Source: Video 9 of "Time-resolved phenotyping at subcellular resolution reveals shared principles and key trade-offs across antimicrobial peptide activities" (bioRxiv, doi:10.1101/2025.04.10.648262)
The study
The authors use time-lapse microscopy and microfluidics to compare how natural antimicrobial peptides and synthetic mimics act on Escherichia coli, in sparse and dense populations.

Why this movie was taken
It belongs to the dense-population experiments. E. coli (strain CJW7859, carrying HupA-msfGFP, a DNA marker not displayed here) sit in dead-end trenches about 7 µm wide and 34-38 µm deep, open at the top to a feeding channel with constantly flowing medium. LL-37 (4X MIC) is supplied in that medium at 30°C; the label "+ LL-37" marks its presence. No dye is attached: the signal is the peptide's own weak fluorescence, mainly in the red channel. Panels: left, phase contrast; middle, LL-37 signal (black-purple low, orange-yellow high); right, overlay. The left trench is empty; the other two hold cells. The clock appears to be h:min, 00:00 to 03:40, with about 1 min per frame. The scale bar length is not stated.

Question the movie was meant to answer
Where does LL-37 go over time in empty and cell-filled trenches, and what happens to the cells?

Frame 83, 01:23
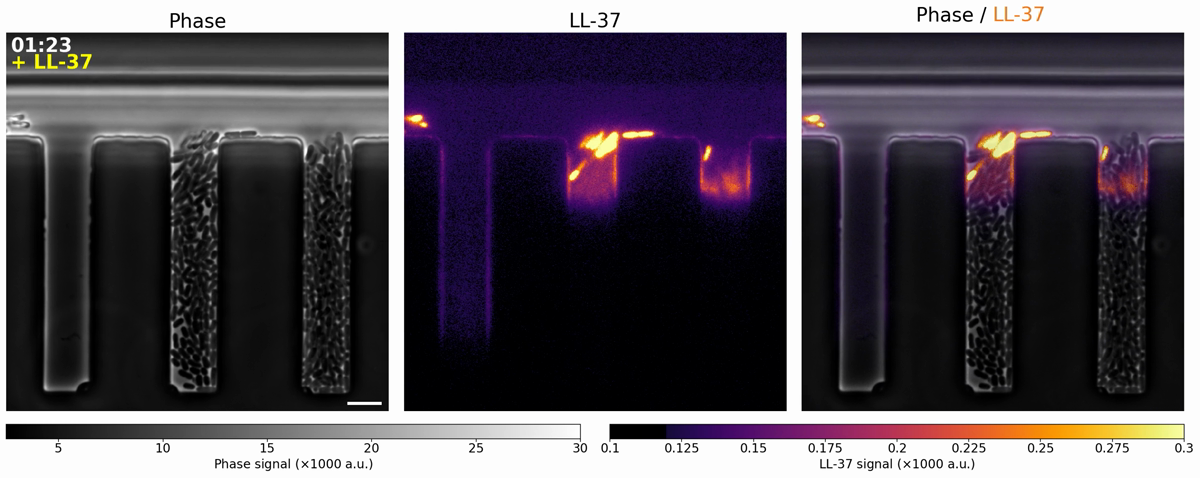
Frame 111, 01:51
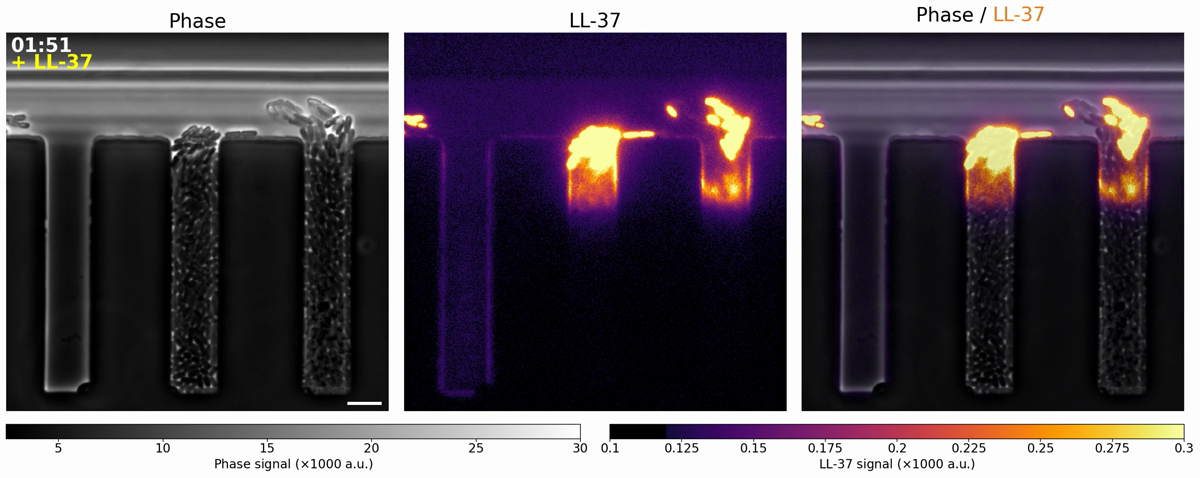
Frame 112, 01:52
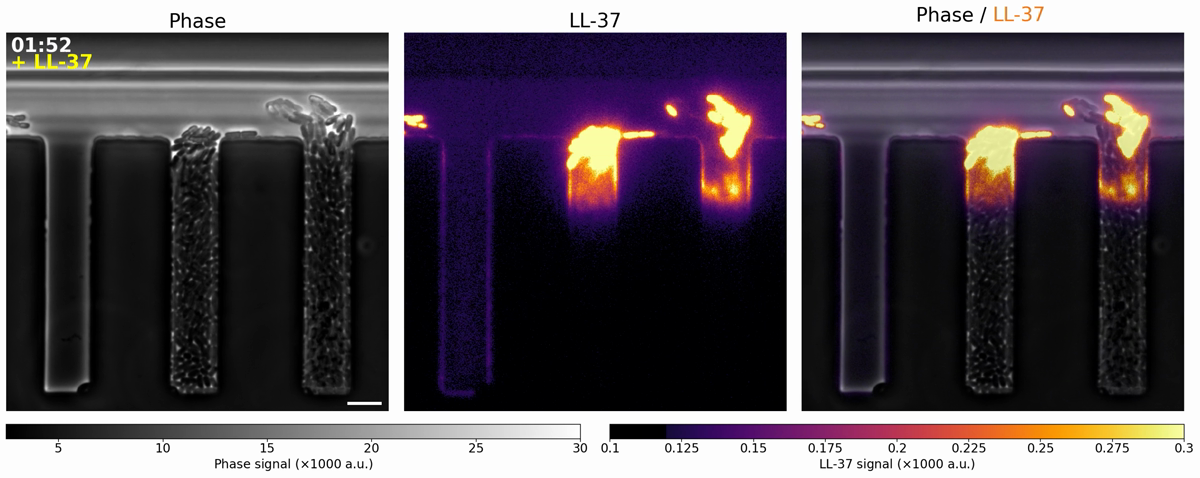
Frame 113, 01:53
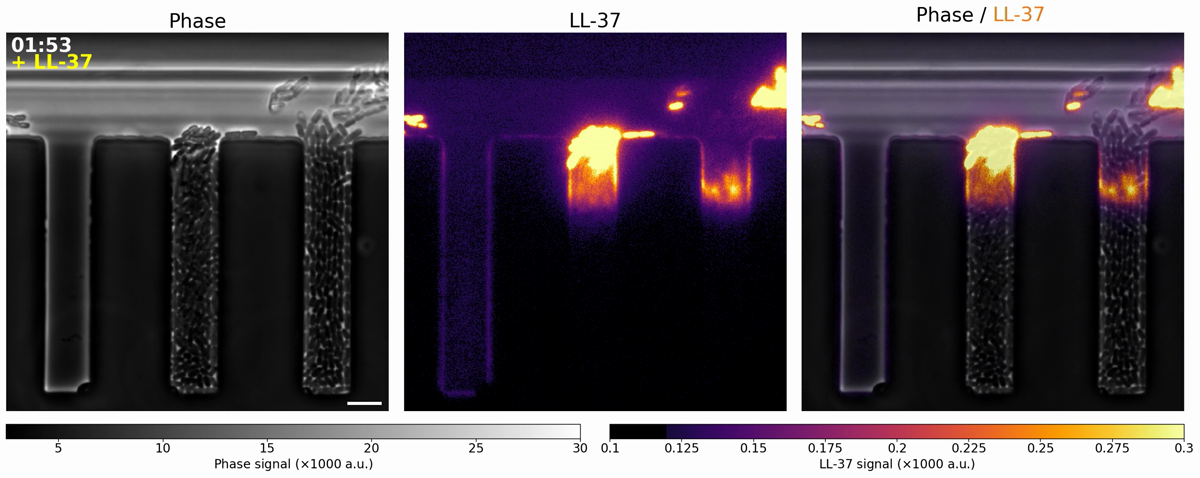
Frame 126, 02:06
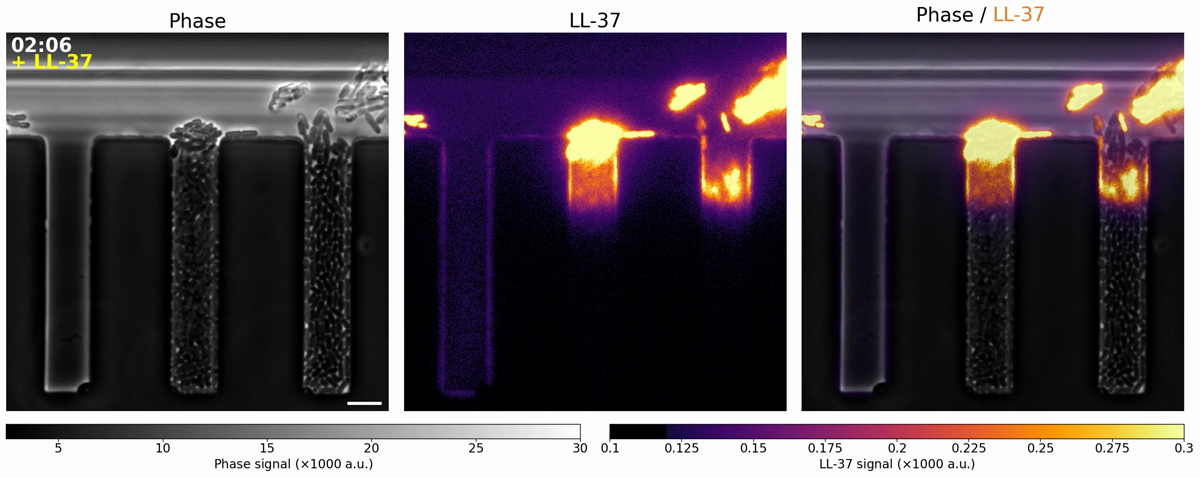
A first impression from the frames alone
The fixed LL-37 band is far brighter than bare trench surfaces, and in the right-hand trench it is brightest at its inner end, not at the mouth. Seen: the band reaches the top of the display range, while the walls of the empty trench stay near the bottom even after more than two hours. From about 01:09 the right-hand band is strongest at its deep end, with a dimmer gap toward the mouth. Its patches hold their positions until about 02:56, and the band still saturates at 03:22 where phase shows fluid. My notes blamed trench surfaces, but the empty trench shows that bare walls do not bind this much. Simple adsorption from the mouth should also be strongest near the mouth. Inference: the peptide is held by something cells supplied, such as shed lipopolysaccharide, vesicles, DNA or a stuck residue. Another possibility is that LL-37 diffusing in precipitates where it meets polyanions diffusing out, which would form a stationary band at depth. An extracellular peptide trap of this kind would add to capture by cells.

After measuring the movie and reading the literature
Antimicrobial peptide stays put while bacteria move past
In both bacteria-filled trenches of this one movie, a bright peptide band inside the trench keeps its place and pattern while the cells slide past or are flushed away, so much of that peptide sits outside the moving cells; what holds it there was not tested.

What is missing comes first: nothing was stained, no trench was fully cleared of cells, and none was emptied before LL-37. The movie can say where the peptide is, not what holds it. It covers two occupied trenches and one empty one.

LL-37 enters dead-end trenches packed with E. coli and stops in the outer part. The paper reads the bright zone as peptide inside frontline cells. Part of it is: bright cells at the mouth leave with flow, and when the middle clump jumped out at frame 127 the mouth fell from 254 to 62-75 on the display scale.

The band inside the trench behaves differently, in two of two occupied trenches. Because fixed walls could fake a fixed pattern, I repeated the test on inner columns with row and column averages removed. Across the two unclipped flushes the peptide pattern held (0.88 and 0.97) while cell texture did not (0.21 and 0.03). The measure detected imposed shifts and the moving bright clump. Over fluid the band was as bright as over cells in the middle trench, and at the display ceiling in the right one. In the right trench the excess is at least 15 times that of the empty trench's floor and six times its side walls.

Some results go the other way. In the middle trench one cell-movement interval, frames 113-126, kept only 0.43 of its pattern, and the pattern drifted 6 pixels. In the right trench the pattern shifted 3 pixels inward during frames 202-210. The outer part of the band faded within about 15 minutes after that flush, over fluid and cells alike. The deposit is long-lived only at its inner part, where clipping would hide small losses.

The band is brightest 7-8 um inside. The right trench shows this from frame 66-76 with cells at its mouth; the middle trench only after its mouth cells leave. Loss of peptide from the mouth end could explain the later cases.

I conclude that much of the in-trench peptide in these two trenches is extracellular and surface-held (0.85). A cell-supplied binder is possible but untested (0.5); a worn Pluronic coating is a real rival. Figs 5H and S8E plot the persistent band, attributed to absorption by cells. The nearest opened paper, PMC6298785, shows LL-37 retained in cells; curli capture is known (PMC2908543). What is new is watching the band stay while cells pass. Decisive test: clear all cells and image beside never-occupied and pre-emptied trenches, unclipped, with LPS, RNA and DNA stains.

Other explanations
(a) All in-trench signal is inside frontline cells (paper's reading). FOR: mouth cells and crust are bright and leave with flow; weak M f113-126 pattern. AGAINST: edge-controlled pattern retention in 2 of 2 unclipped flushes; signal over fluid in 2 of 2 trenches. 0.07 for the band as a whole. 
(b) Growing cells wear off the Pluronic coating and expose stickier PDMS/glass. FOR: coating and PDMS ratio were chosen to limit binding; would occur only in occupied trenches. AGAINST: the occupied R mouth stayed dim to f76. 0.25. 
(c) Precipitation where incoming LL-37 meets outgoing polyanions. FOR: in R the peak moves in and parks. AGAINST: seen in 1 trench this early, no chemistry. 0.15. 
(d) Even deposit with its mouth end lost by desorption or wear. FOR: after f202 the outer part fades over fluid and over cells alike, which can make the late inner peak by itself. AGAINST: R's mouth was dim from f66, before any flush. 0.4 as cause of the inner peak. 
(e) Brighter fluorescence per peptide on binding: untested; would lower the amount ratio, not the position result. 
(f) Stuck ghost cells: none seen in the cleared strip, 1 trench. 0.05. 
(g) Artefacts: walls and deep edge controlled; crust haze small in the empty trench (middle 20-31 index); no repeated frames; clipping limits tests after about f182.

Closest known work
Nearest opened: PMC6298785, Snoussi et al. 2018. Same: E. coli, LL-37, retained peptide protects other cells. Differs: retention is in cells; the passages read show no extracellular deposit. 
PMC2908543 (opened): curli binds and pulls down LL-37, 'trapped in the net of curli'. Same: extracellular capture by a bacterial product. Differs: biochemical and cell-surface, no deposit followed in place. 
PMC8386409 (opened): vesicles protect against peptides including LL-37; LL-37 did not raise vesicle release. Candidate binder only. 
PMC10285323 (opened): RNase improves LL-37 at high inoculum; no spatial data. 
PMC13384500 (opened): RNA alters LL-37 aggregation in vitro. 
Not opened: PMC6338858 (LL-37 stays bound in single cells), PMC7403366 (LL-37 fragment fibrils), PMC7019490 (peptides on PDMS). 
Left as new: direct time-lapse evidence, in 2 trenches, of an LL-37 band that stays in place as cells pass through it.

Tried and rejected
First correlation test lacked a control for static walls; replaced by a check. 
My earlier statement that the band fades only where open fluid touches it is withdrawn: at row 132 fluid and cell pixels fade alike. 
Fixed DNA band in Video 7 (f300-570 average): green only in mouth clusters, nothing deep; weak evidence against DNA (other strain, 2X MIC, 5 nM dye, wide display scale). 
Cell-free mouth as cause of the R gap: rejected, cells present f58-80. 
Cell-shaped pattern: same-frame LL-37/phase correlation -0.12 to 0.28, though the later values of 0.2-0.28 are not zero. 
Empty trench front takes about 36-39 min to reach the bottom (f55 to f91-94); slower than I expect for free diffusion, so bare walls probably bind some peptide (inference).

